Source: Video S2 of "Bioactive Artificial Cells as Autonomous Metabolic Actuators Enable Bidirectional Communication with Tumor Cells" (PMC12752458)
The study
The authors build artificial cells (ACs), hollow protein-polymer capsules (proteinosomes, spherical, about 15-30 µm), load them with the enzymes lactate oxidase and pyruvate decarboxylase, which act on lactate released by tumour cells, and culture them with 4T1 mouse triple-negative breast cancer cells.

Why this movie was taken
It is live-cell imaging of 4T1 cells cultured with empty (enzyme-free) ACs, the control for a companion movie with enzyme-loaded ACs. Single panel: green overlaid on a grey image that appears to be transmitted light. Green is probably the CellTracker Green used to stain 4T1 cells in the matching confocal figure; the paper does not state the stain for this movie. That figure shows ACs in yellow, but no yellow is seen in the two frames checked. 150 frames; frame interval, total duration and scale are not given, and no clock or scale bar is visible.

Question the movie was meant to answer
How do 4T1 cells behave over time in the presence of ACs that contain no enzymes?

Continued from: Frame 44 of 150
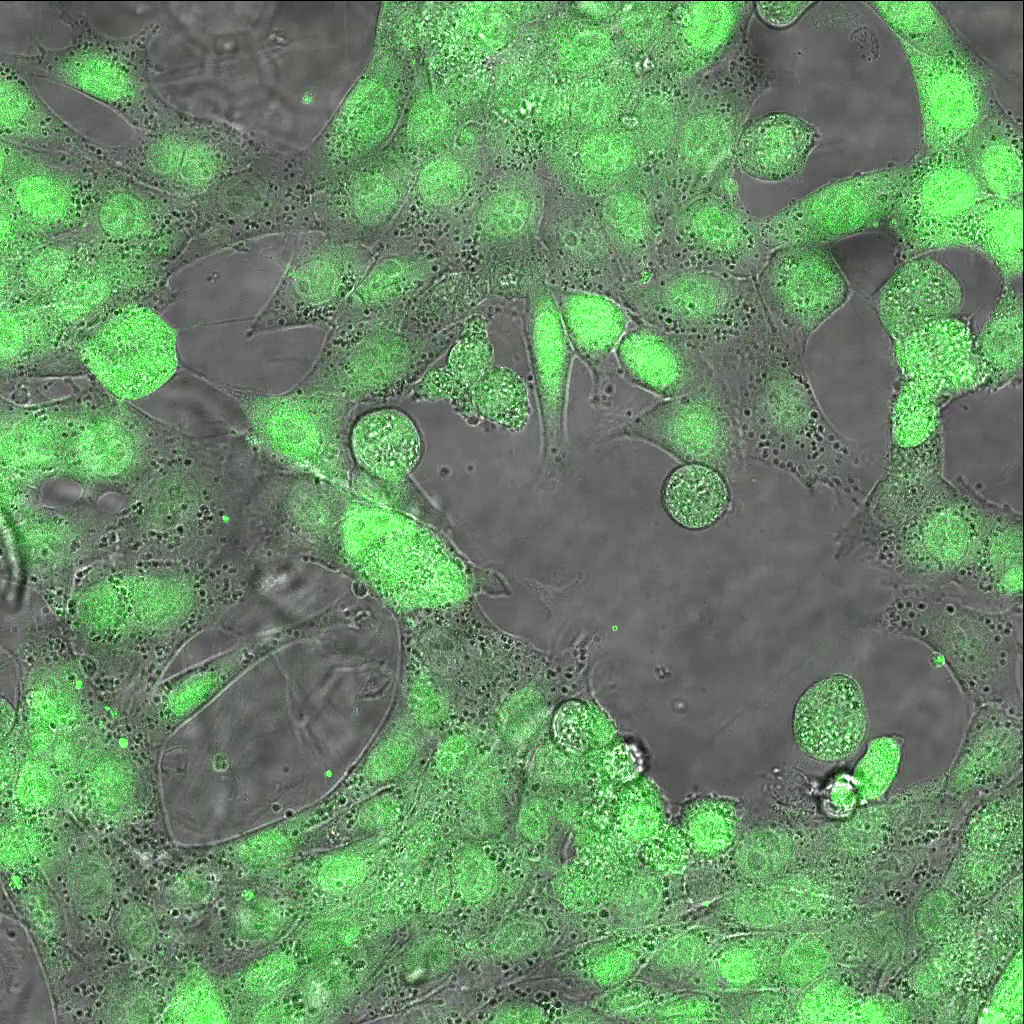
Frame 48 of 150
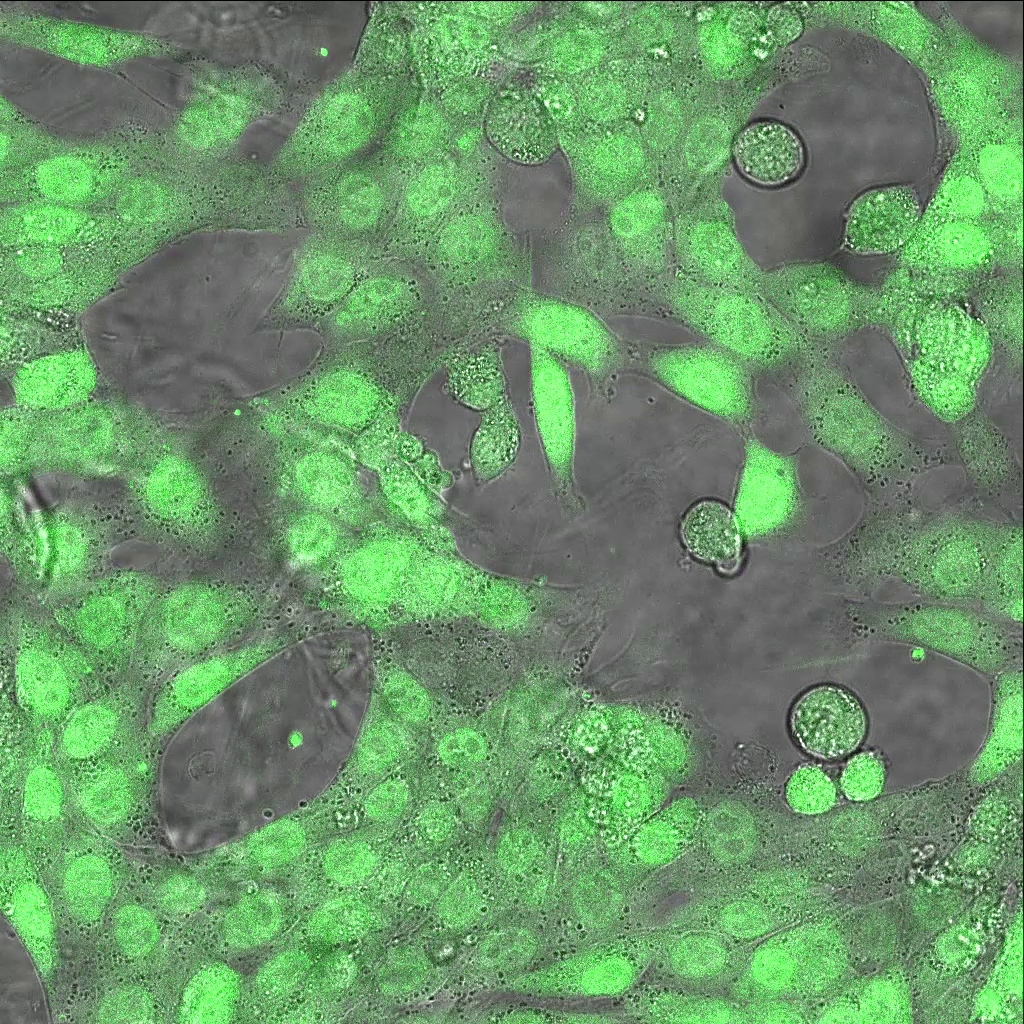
Division continues to turn over the 4T1 sheet, and several rounded cells declare their fate. The polygonal cell at left rounds by frame 45, becomes lobed and blebbing at 46, then smooths and re-spreads, supporting mitosis, although its second daughter is hard to follow. The pocket's left-margin sphere gives way to smaller beaded bodies at frame 46 that flatten along the margin, also fitting division.

At far right, the round cell above the bright mass erupts into lobes that withdraw by frame 47; kept label and reattachment favour blebbing cytokinesis over death. On the lower band, the site that collapsed earlier holds granular, well-labelled cells from frame 46, so blebbing division now fits it better than apoptosis, though one cell could still have been lost there. Both lower-right daughters become smooth, well-labelled spheres, though neither has spread.

New rounding follows. The spindle-shaped cell beside those daughters becomes a large sphere by frame 45 and holds. A cell bridging two gaps at upper right contracts within the last step, while the cell beside it is already a sphere. The sphere in the central gap holds until frame 48, then blebs, perhaps starting division. A fresh beaded cluster near the lower-right edge could be death or division.

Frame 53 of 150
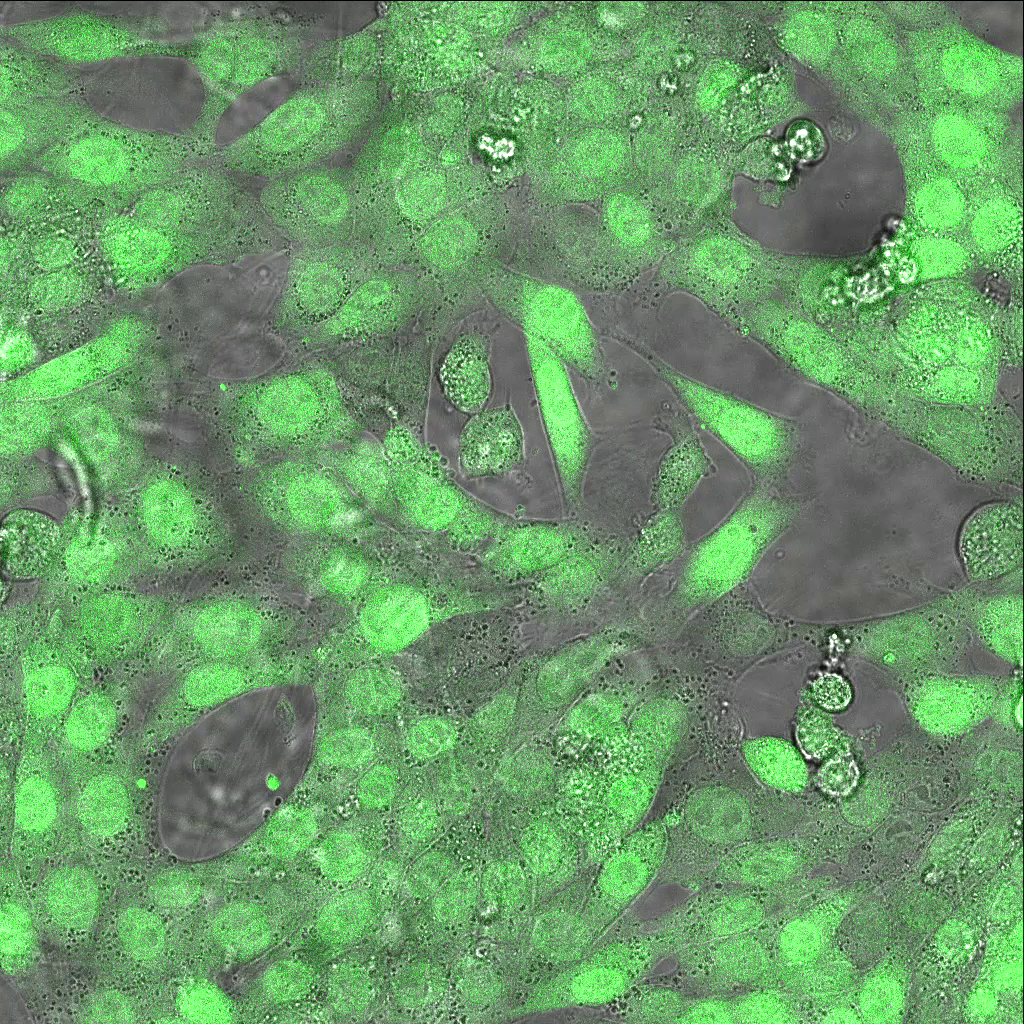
Several of the held 4T1 spheres turn out to be mitotic cells, dividing almost in sequence. The central-gap cell, already blebbing, becomes two spheres by frame 49, blebs again, and by frame 52 has two granular daughters respreading. The large lower-right sphere stays round until frame 50, pinches at frame 51, then becomes a blebbing chain. The upper-right sphere pinches a step later, while its contracted neighbour rounds by frame 49 and splits at frame 52. Both sites end refractile and beaded, probably from cortical blebbing as cytokinesis finishes, though daughter survival is unsettled.

The round cell at the top erupts at frame 51 into a half-round body and refractile lobes, which draw into a compact cluster by 53 with faint granular cytoplasm around it. Violent cytokinesis or apoptosis could explain this.

Of the older bright lower-right pair, one finally spreads, while the other turns compact and refractile from frame 52. At far right the bright mass flattens, further weakening early death, while a granular cell nearby retracts and rounds as the adjoining gaps merge. Proliferation continues beside the empty capsules.

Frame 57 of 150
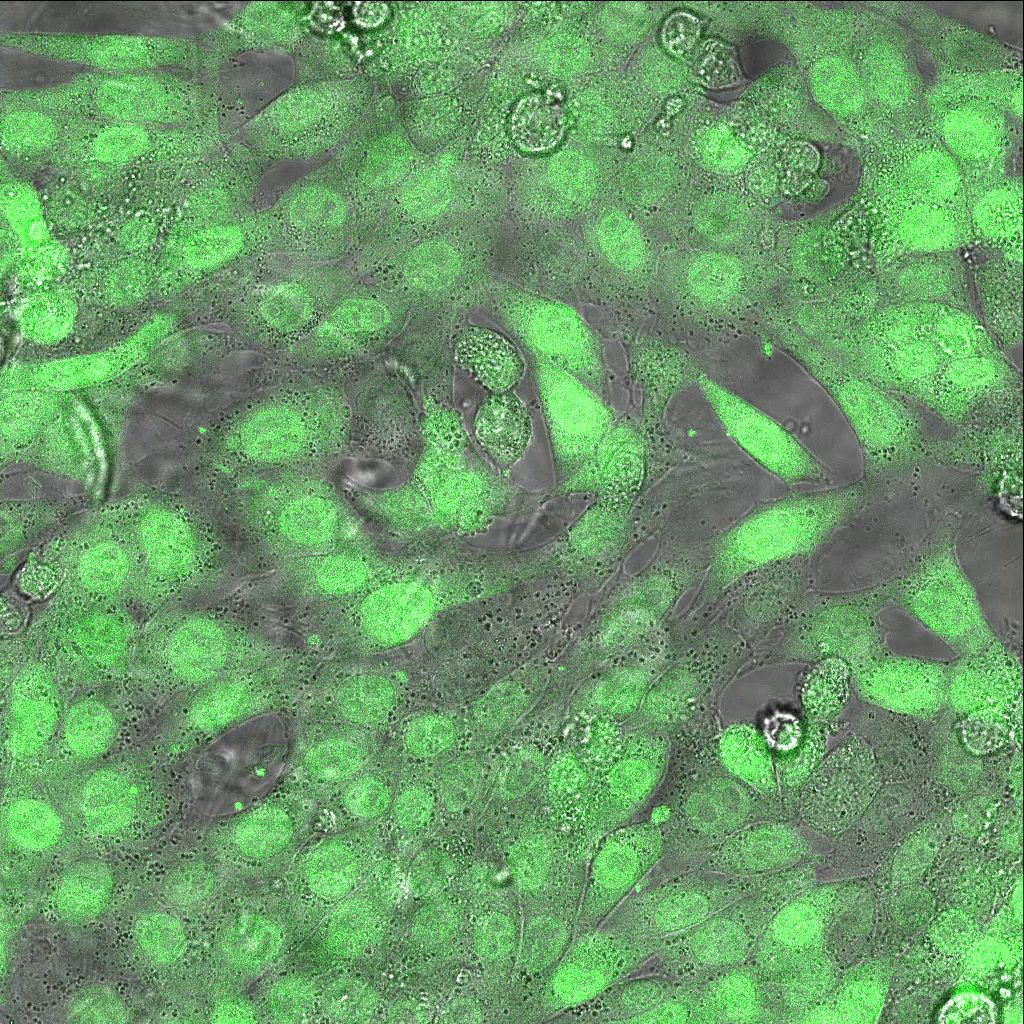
Gap closure now outpaces tearing in the 4T1 sheet, while rounded cells keep resolving. Around the right-hand gap, neighbours and thin, weakly labelled lamellae advance over the substrate, narrowing and subdividing the opening beside two tapered cells. The lower-left hole also shrinks steadily, probably through lamellipodial crawling and actomyosin pulling on its margins.

The central-gap daughters stretch into spindles by frame 54, separate and join the closing sheet by 57, so that division produced two living cells. The older pocket pair instead stays compact and granular. The upper-right mitotic sites support daughter survival: one loses its blebs and becomes two granular lobes, while the other's refractile beads flatten into the margin. A cell above them becomes a sphere by frame 55 and two bodies by frame 57. The left-edge sphere becomes two at frame 56, also fitting division.

At lower right, the dividing chain's bodies smooth and one elongates. The compact refractile body against them is the older bright daughter, which keeps strong label without spreading, so delay or death is possible. The right-edge sphere turns beaded at frame 55, its fate open. At the top, the refractile cluster becomes a granular labelled patch by frame 55, favouring blebbing division over apoptosis, and a neighbour rounds beside it.

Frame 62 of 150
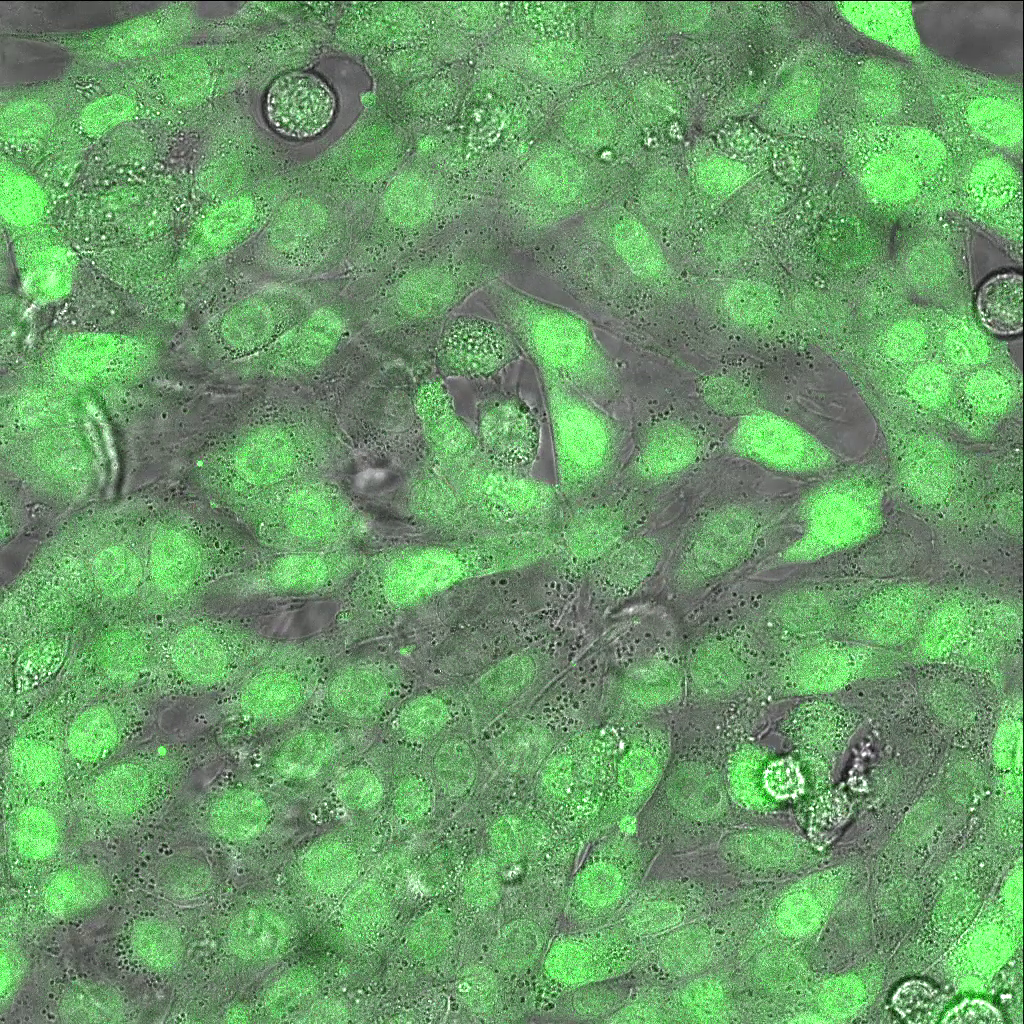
The 4T1 sheet approaches confluence as neighbours seal its right-hand openings. The small triangular hole closes by frame 60, and weakly labelled lamellae cover most of the gap beside it by frame 62. The tapered cells shorten and broaden as contacts form around them, probably redistributing tension.

Respreading accompanies closure. The upper-right and left-edge pairs lose their rounded outlines, supporting completed division, and the older pocket pair separates, its upper cell flattening again. The top sphere collapses into refractile lobes at frame 59, then flattens into a granular labelled patch by frame 62, so blebbing cytokinesis or recovery now seems likelier than death.

New rounding continues: one cell at upper left and one at the right edge become spheres by frames 60 and 59 and hold, probably in mitosis. The dim granular cell at lower right rounds by frame 60, turns refractile, then abruptly becomes two beaded clusters at frame 62; violent cytokinesis or apoptosis remains possible. The compact refractile daughter beside it persists without spreading but keeps strong label, so delayed respreading is as likely as death.

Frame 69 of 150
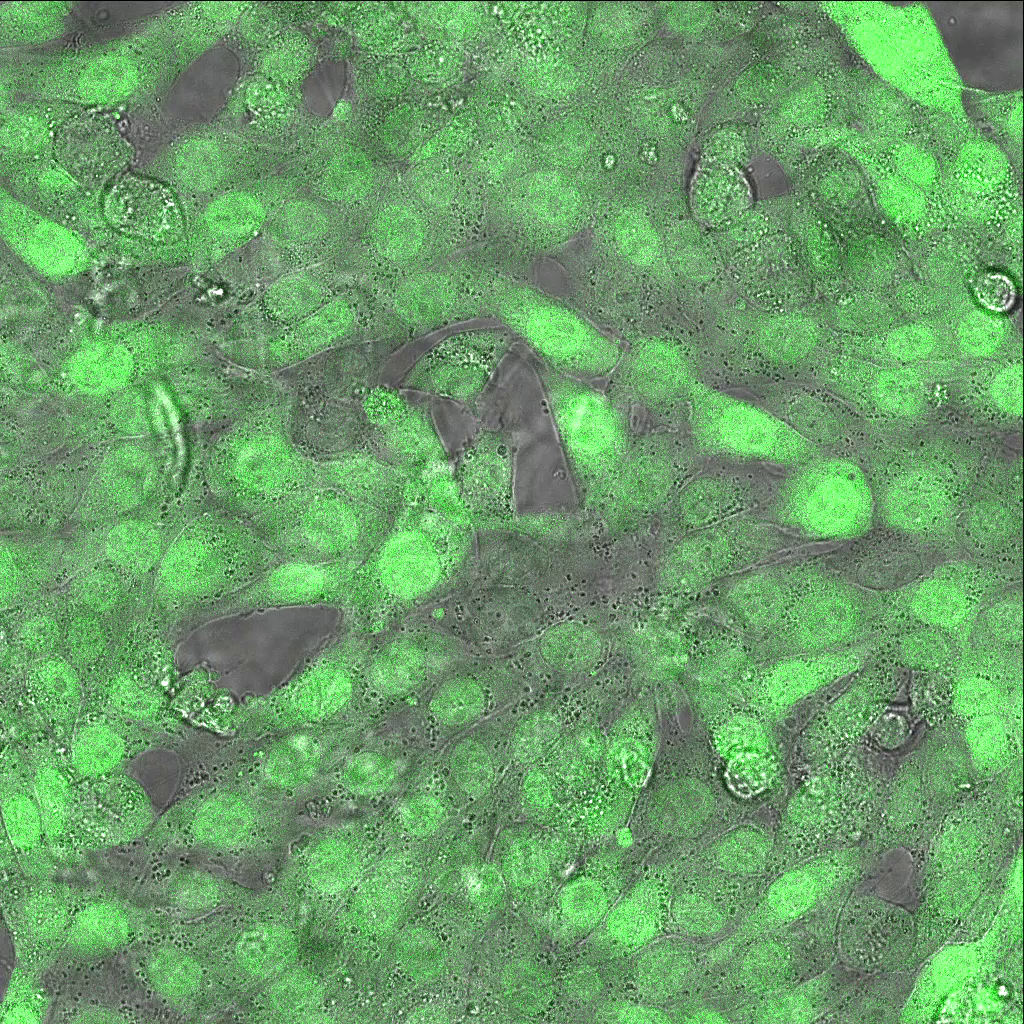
Tension reopens small parts of the 4T1 sheet while spreading seals larger ones, so net cover still rises, to about nine tenths of the field. The right-hand gap is covered by frame 67, as one tapered cell broadens and the other becomes rounder. Yet the central pocket widens from frame 65, and a clean opening appears at lower left by frame 67. There, a granular cell at the margin pulls back and rounds, then becomes lobed and beaded at frame 69; blebbing division or death is possible.

Mitosis explains the upper-left sphere: it becomes two by frame 63, then flattens into granular, respreading cells. The right-edge sphere splits around the same time and turns beaded, but a small refractile body remains unspread, so daughter survival is uncertain.

At lower right, the two beaded clusters smooth into granular, spread cells by frame 65, favouring violent cytokinesis over apoptosis. The compact refractile body beside them starts to broaden and regains an even label at frames 68 and 69, as a late-spreading daughter would. Another cell at upper right contracts late, baring substrate; mitotic entry or failed adhesion could explain it.

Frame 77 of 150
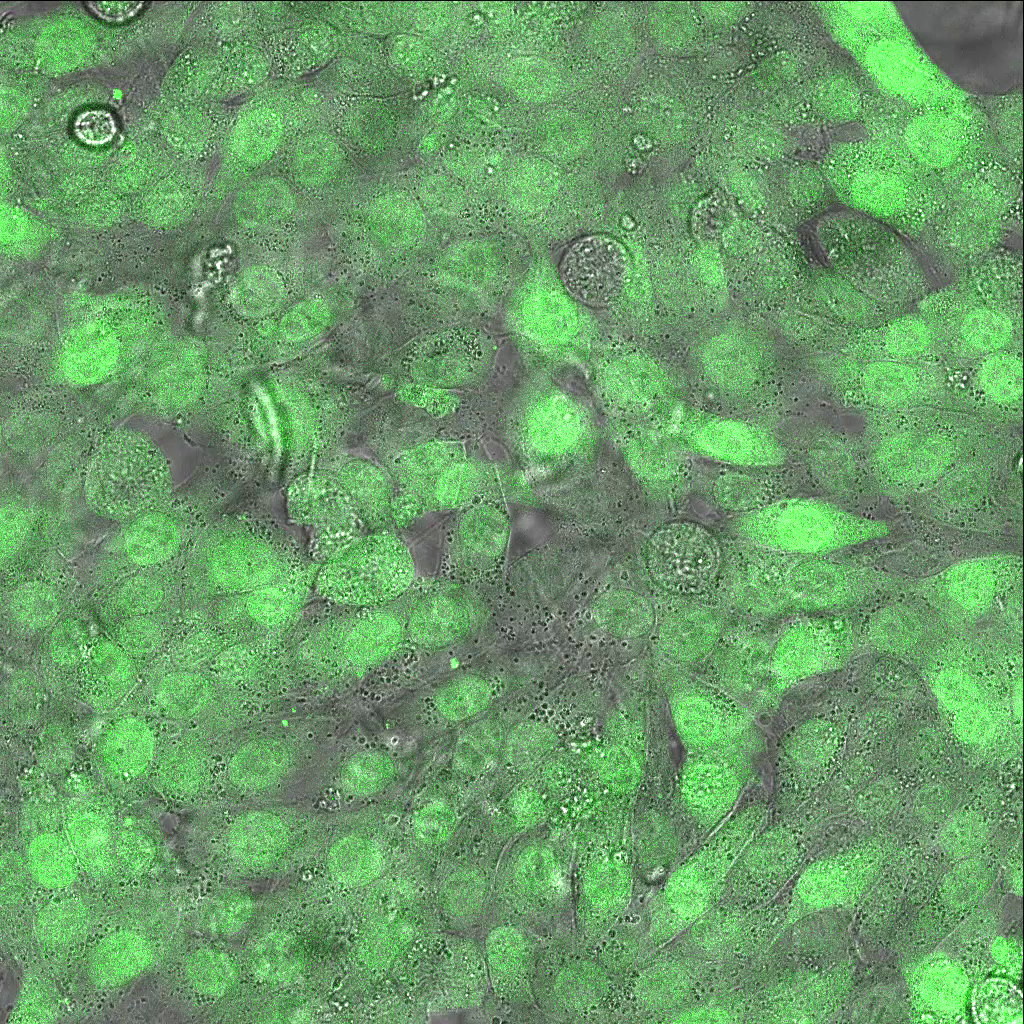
Mitotic rounding and respreading remain in balance in the 4T1 sheet, which keeps nearly all of its cover to frame 77. The beaded cell at the lower-left opening smooths at frame 70 and gives way to flat granular cells as the gap nearly closes by frame 73, favouring blebbing division over death. The cell below it rounds at frame 70, becomes lobed and refractile at 71, then respreads. Crawling neighbours also shrink the central pocket.

A new group of cells rounds while this happens. Left of the pocket, a large granular cell holds round from frame 72 to 76, then splits into unequal lobes, probably in cytokinesis, as its bright neighbour loses its nuclear outline and domes. Two weakly labelled granular spheres form farther right by frame 76, probably in mitosis.

At upper left, two adjacent cells compact abruptly at frame 70; one soon loses its rounded outline, but the other stays refractile, perhaps dying. At lower right, the compact body loses its refractile rim and becomes a second well-labelled cell against its bright neighbour by frame 73, so it was a slow daughter and not a dying one.

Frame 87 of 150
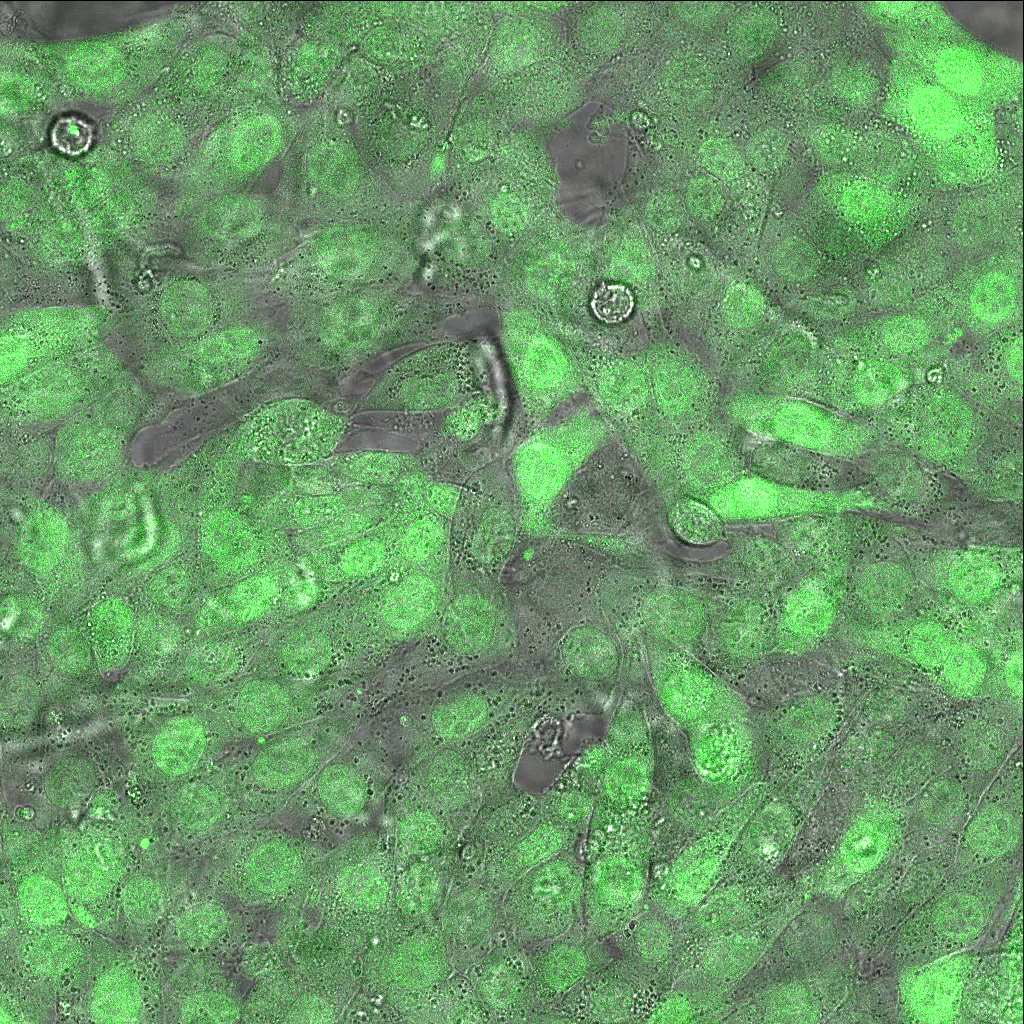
Mitosis now explains the weakly labelled spheres beside and above the central pocket, but respreading is slower than division. Each 4T1 cell is already two refractile bodies at frame 79. The lower pair blebs at frame 80 and leaves one obvious sphere by 82, which loses its refractile rim only at 87; the upper site still holds a refractile sphere. The other daughters probably flattened into the sheet, although overlap or loss is possible.

Other divisions resolve faster. The large granular cell left of the pocket and its bright neighbour are blebbing lobes at frame 78 and part of a flat, well-labelled patch by 80. A granular cell at left becomes two spheres by frame 79, then melts into the sheet by 82. Bright cells beside the pocket lose their domed form and spread into angular shapes, probably rebuilding adhesions.

Tension still opens the sheet: gaps appear at upper centre and left by frame 84, and another bares substrate around a shrunken, beaded cell at lower centre, probably dying. The upper-left sphere remains unspread, strengthening the death reading, while the upper-right opening has closed.

